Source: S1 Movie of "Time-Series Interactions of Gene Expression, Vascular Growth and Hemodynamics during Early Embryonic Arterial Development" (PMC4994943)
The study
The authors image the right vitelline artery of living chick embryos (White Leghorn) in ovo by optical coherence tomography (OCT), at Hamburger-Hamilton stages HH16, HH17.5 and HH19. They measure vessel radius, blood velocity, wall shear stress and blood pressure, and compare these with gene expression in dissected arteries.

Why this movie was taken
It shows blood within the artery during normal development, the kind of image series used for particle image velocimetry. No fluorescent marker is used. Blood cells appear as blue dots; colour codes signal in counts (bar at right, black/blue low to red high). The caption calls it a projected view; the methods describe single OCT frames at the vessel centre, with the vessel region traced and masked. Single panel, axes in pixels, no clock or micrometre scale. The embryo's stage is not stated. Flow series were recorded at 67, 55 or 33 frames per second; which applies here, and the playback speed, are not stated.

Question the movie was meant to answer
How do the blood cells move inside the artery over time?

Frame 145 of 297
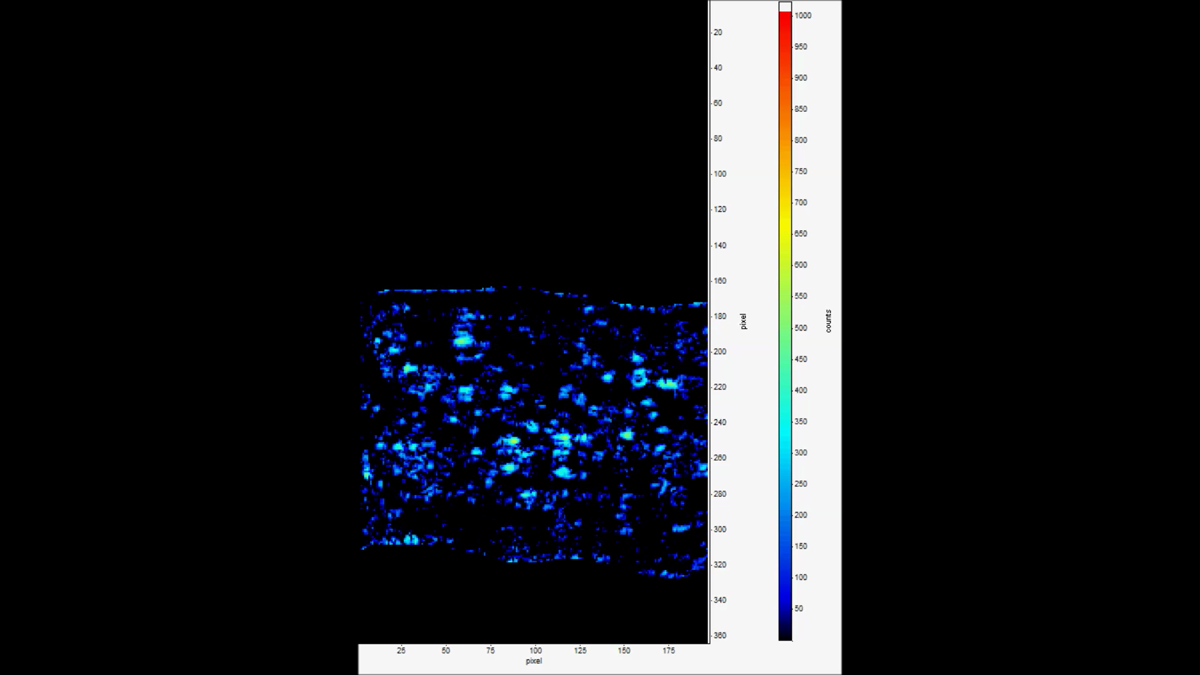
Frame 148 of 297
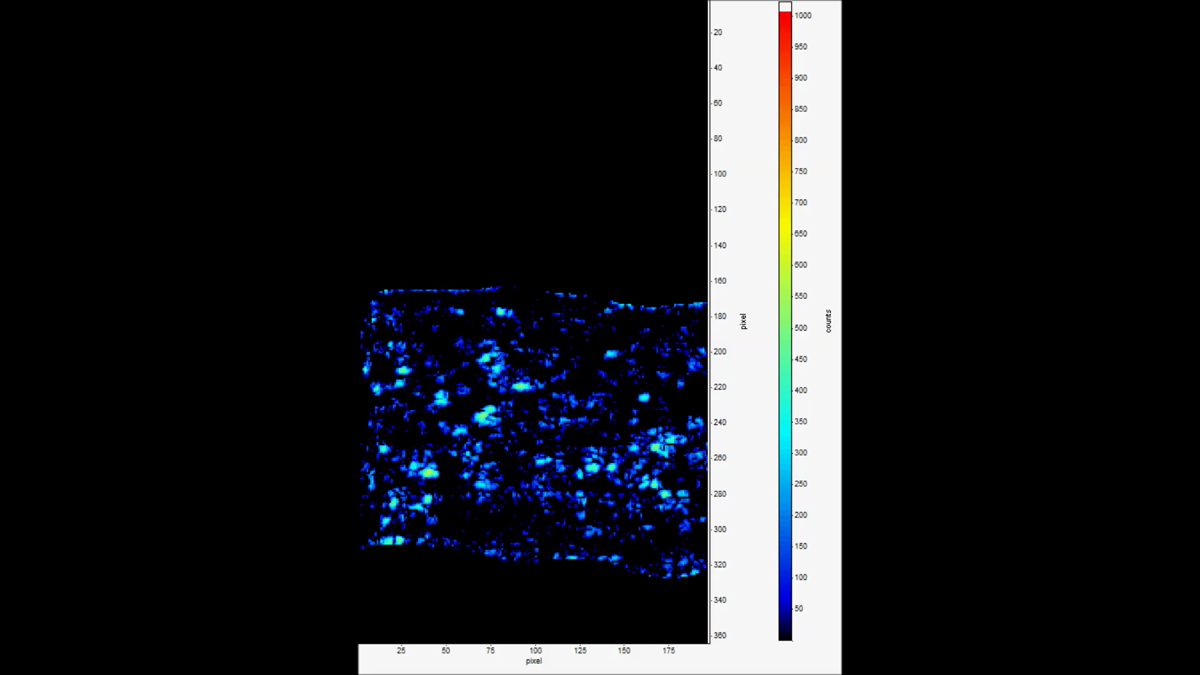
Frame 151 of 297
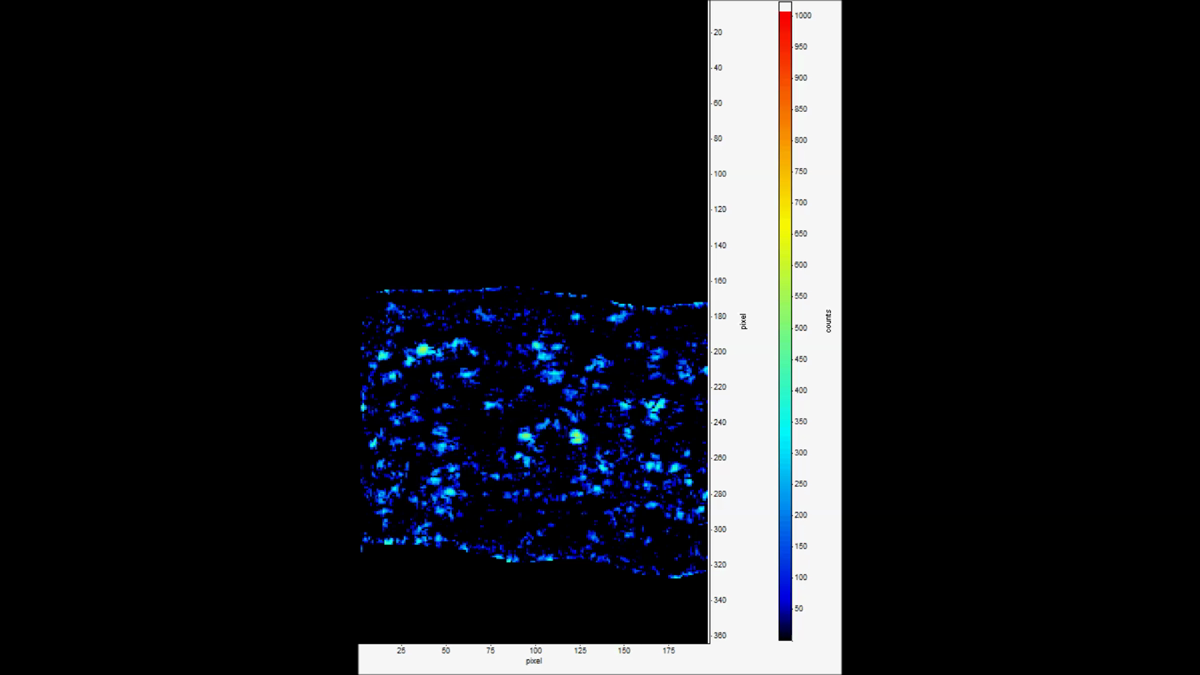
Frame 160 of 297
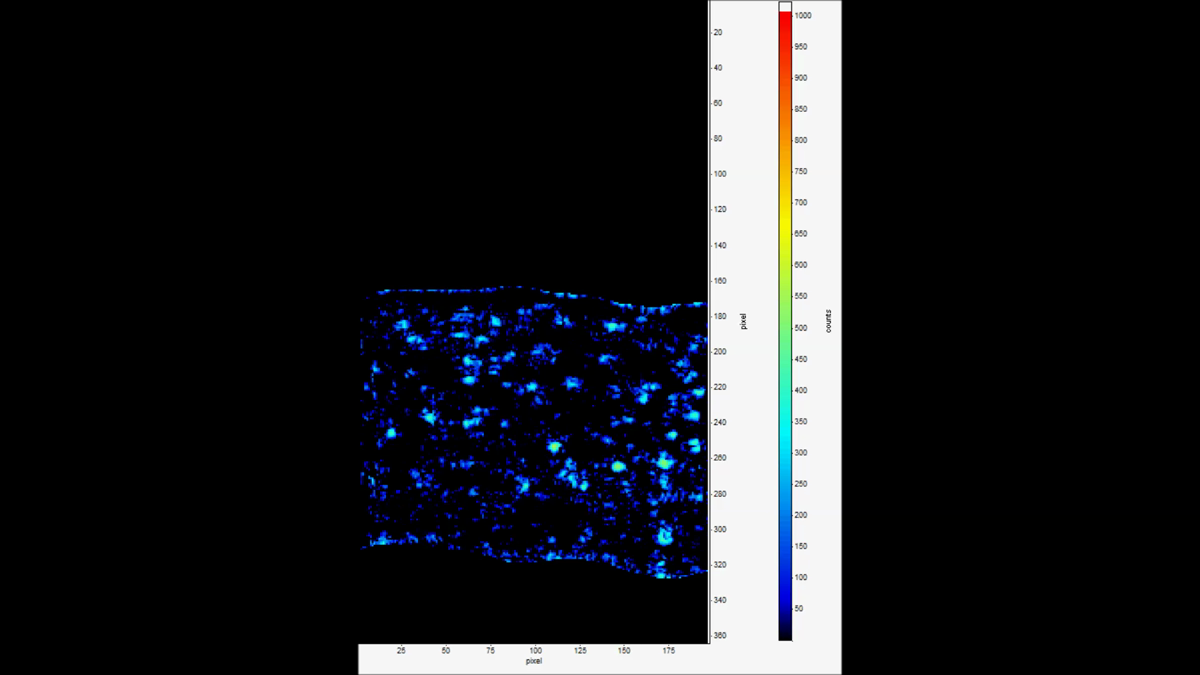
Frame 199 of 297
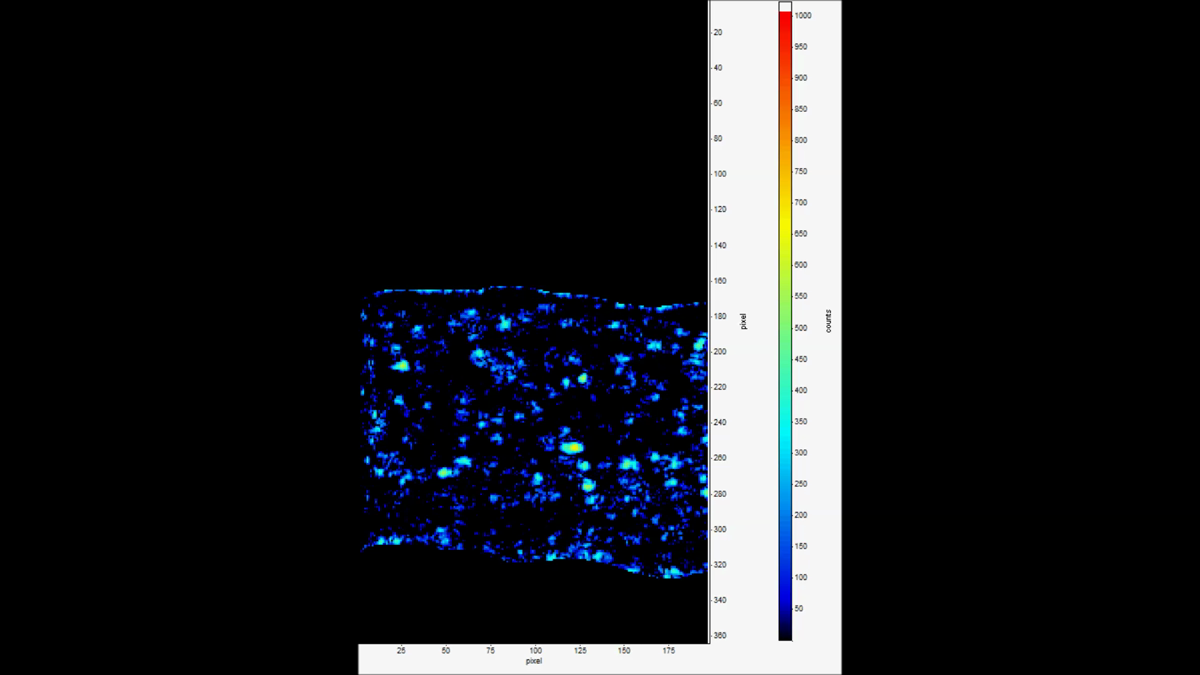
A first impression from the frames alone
A flow echo: after pausing and reversing, the blood rebuilds almost the same cell arrangement 42 frames later. Seen: frame 202 closely reproduces frame 160. The two strong scatterers in the core and deep lumen, a third farther forward at similar depth, a faint near-wall cluster below it, and clusters in the upper lumen all lie within a few percent of the segment of their earlier places. Frames 169 and 194 pair in the same way. The notes matched 167 with 193, and only the deep scatterers at 199 with 160; this widens the match to a longer interval and to several depths with different speeds. Inference: every layer has given back its own displacement, as in largely reversible laminar flow with little mixing or drift across streamlines. For nearly half a beat the same cells and plasma are probably presented to this stretch of endothelium. I have not seen this described for this artery, but have not searched.

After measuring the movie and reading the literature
Reversing embryonic blood partly rebuilds its cell pattern
In one filmed chick embryo artery, the pattern of blood cells was pulled apart and then partly rebuilt each time the flow stopped and ran backwards (3 of 3 reversals), and in 2 of 2 beats that could be tested it appeared a third time when forward flow resumed.

First, what could not be tested. There is one movie, of one vessel of unstated stage. The cause of the effect was not manipulated, plasma is invisible, and the loss of pattern cannot be assigned to mixing. The tests that could be run follow.

Late in each heartbeat, blood in this embryonic artery slows, stops, creeps backwards and is pushed forward again. The first reader noticed that cells reappear in their earlier places. The pixels bear this out. The file holds 99 distinct images, each tripled, so 42 frames are 14 images, 46% of a beat. Frames 160 and 202 correlate at 0.40; 3,003 unrelated pairs never exceed 0.135. The match disappears within one image and comes back only at the mirrored time. It does so at 3 of 3 reversals.

The return is partial. Half of the brightest blobs find a partner (10 of 20). By depth, 38 of 42 band tests pass, but the deepest band only 4 of 7, and the mid-core match in the named pair is marginal. Thin strips come back within 5 pixels in 19 of 20 cases for that pair, but in 11 and 15 of 20 in the other beats. Images taken before the last part of the forward stroke do not return. The first reader's pair is thus the clearest case, and 'every layer' is too strong.

Layers travel 28 to 61 pixels out and 31 to 52 back, which rigid motion would not give; the upper wall moves at most 2 pixels, and the lower wall could not be measured.

The likely explanation is ordinary: in a vessel this small and slow, viscous forces dominate (my estimate), layers reverse together, and the sheared pattern is un-sheared. One measure speaks less clearly: after correcting for shear, return improves the match plainly in one beat, modestly in one and not in another.

When forward flow resumes, the arrangement appears a third time in 2 of 2 testable beats: image 42 repeats image 23 (0.34), and image 73 matches all 11 images from 55 to 65. Cells therefore stay over this stretch for about 60% of a beat. Repeated exposure of the endothelium is inferred.

The source paper reports backflow, plots it, and calls the movement back-and-forth, without describing the rebuilt arrangement. Reversible suspensions are known in the laboratory (as cited there). I found no report of it in an embryo in ten searches limited to titles and abstracts. It is a real, modest, in vivo case of a known principle.

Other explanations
1. Duplicated, spliced or ping-pong frames. Images are tripled, but 202 is not a copy of 160 (r 0.40, half of bright blobs unmatched), and forward speed exceeds reverse. Probability 0.02.
2. Fixed pattern (wall, mask, stripe). Mean subtracted; match gone one image later and absent between beats. Probability 0.01.
3. Chance resemblance. 0.40 against a null maximum of 0.135; 3 of 3 reversals. Probability below 0.01.
4. Rigid probe or embryo motion. Cell travel depends on depth, 28-61 px. Upper wall strip shifts 0 to -2 px over images 54-73. The lower wall could not be measured (flat correlation, scattered shifts), and the traced mask may fix the wall edge, so rejection rests mainly on the depth profile. Probability 0.03.
5. Core-only return. Near-wall upper band passes 7 of 7 mirrored pairs; deepest band 4 of 7. Rejected for the upper wall, open in part for the deep wall.
6. Irreversible cell mixing as a major part of the missing echo. Not excluded, not separable from slice and timing effects. About 0.3.

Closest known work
Nearest: PMC4994943 (source; opened), same artery: reports back-and-forth flow, backflow fraction and laminar profiles. Left as new: a measured return of the cell arrangement at 3 of 3 reversals, and a third appearance in 2 of 2 testable beats, in this one movie.
PMC6848189 (opened at matching passages): superconductor vortices; its background describes particles returning to their start after each shear cycle below a threshold, first seen in colloids (it cites Pine 2005, Corte 2008). Same principle; not blood, not in vivo.
PMC3936829 (opened at passages): medaka hearts, back-and-forth blood flow after cold, some retrograde flow in controls. No arrangement matching.
PMC4019654 (opened at passages): micro-PIV in developing vessels, Re<<1, fully developed flow. Supports the mechanism; reversal not treated in those passages.
PMC6053396 and PMC8441543 (openings only): periodically sheared suspensions; OCT tracking under sinusoidal shear in vitro.
Ten searches found no in vivo cell-pattern return, but cover only titles and abstracts of open papers.

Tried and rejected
Peak forward velocity and total forward stroke: frame-to-frame correlation falls to the null (0.0-0.2). Band-wise search for the best mirrored image: unreliable at the longest delays, images 51, 81 and 82. Echo loss as a dispersion coefficient: loss grows with displacement but out-of-slice loss and timing cannot be separated. Lower-wall shift as a rigid-motion test: no clear peak. Shear-corrected gain on return as a general test: clear in 1 of 3 beats, modest in 1, absent in 1. Physical speeds and strain: no scale or frame rate.

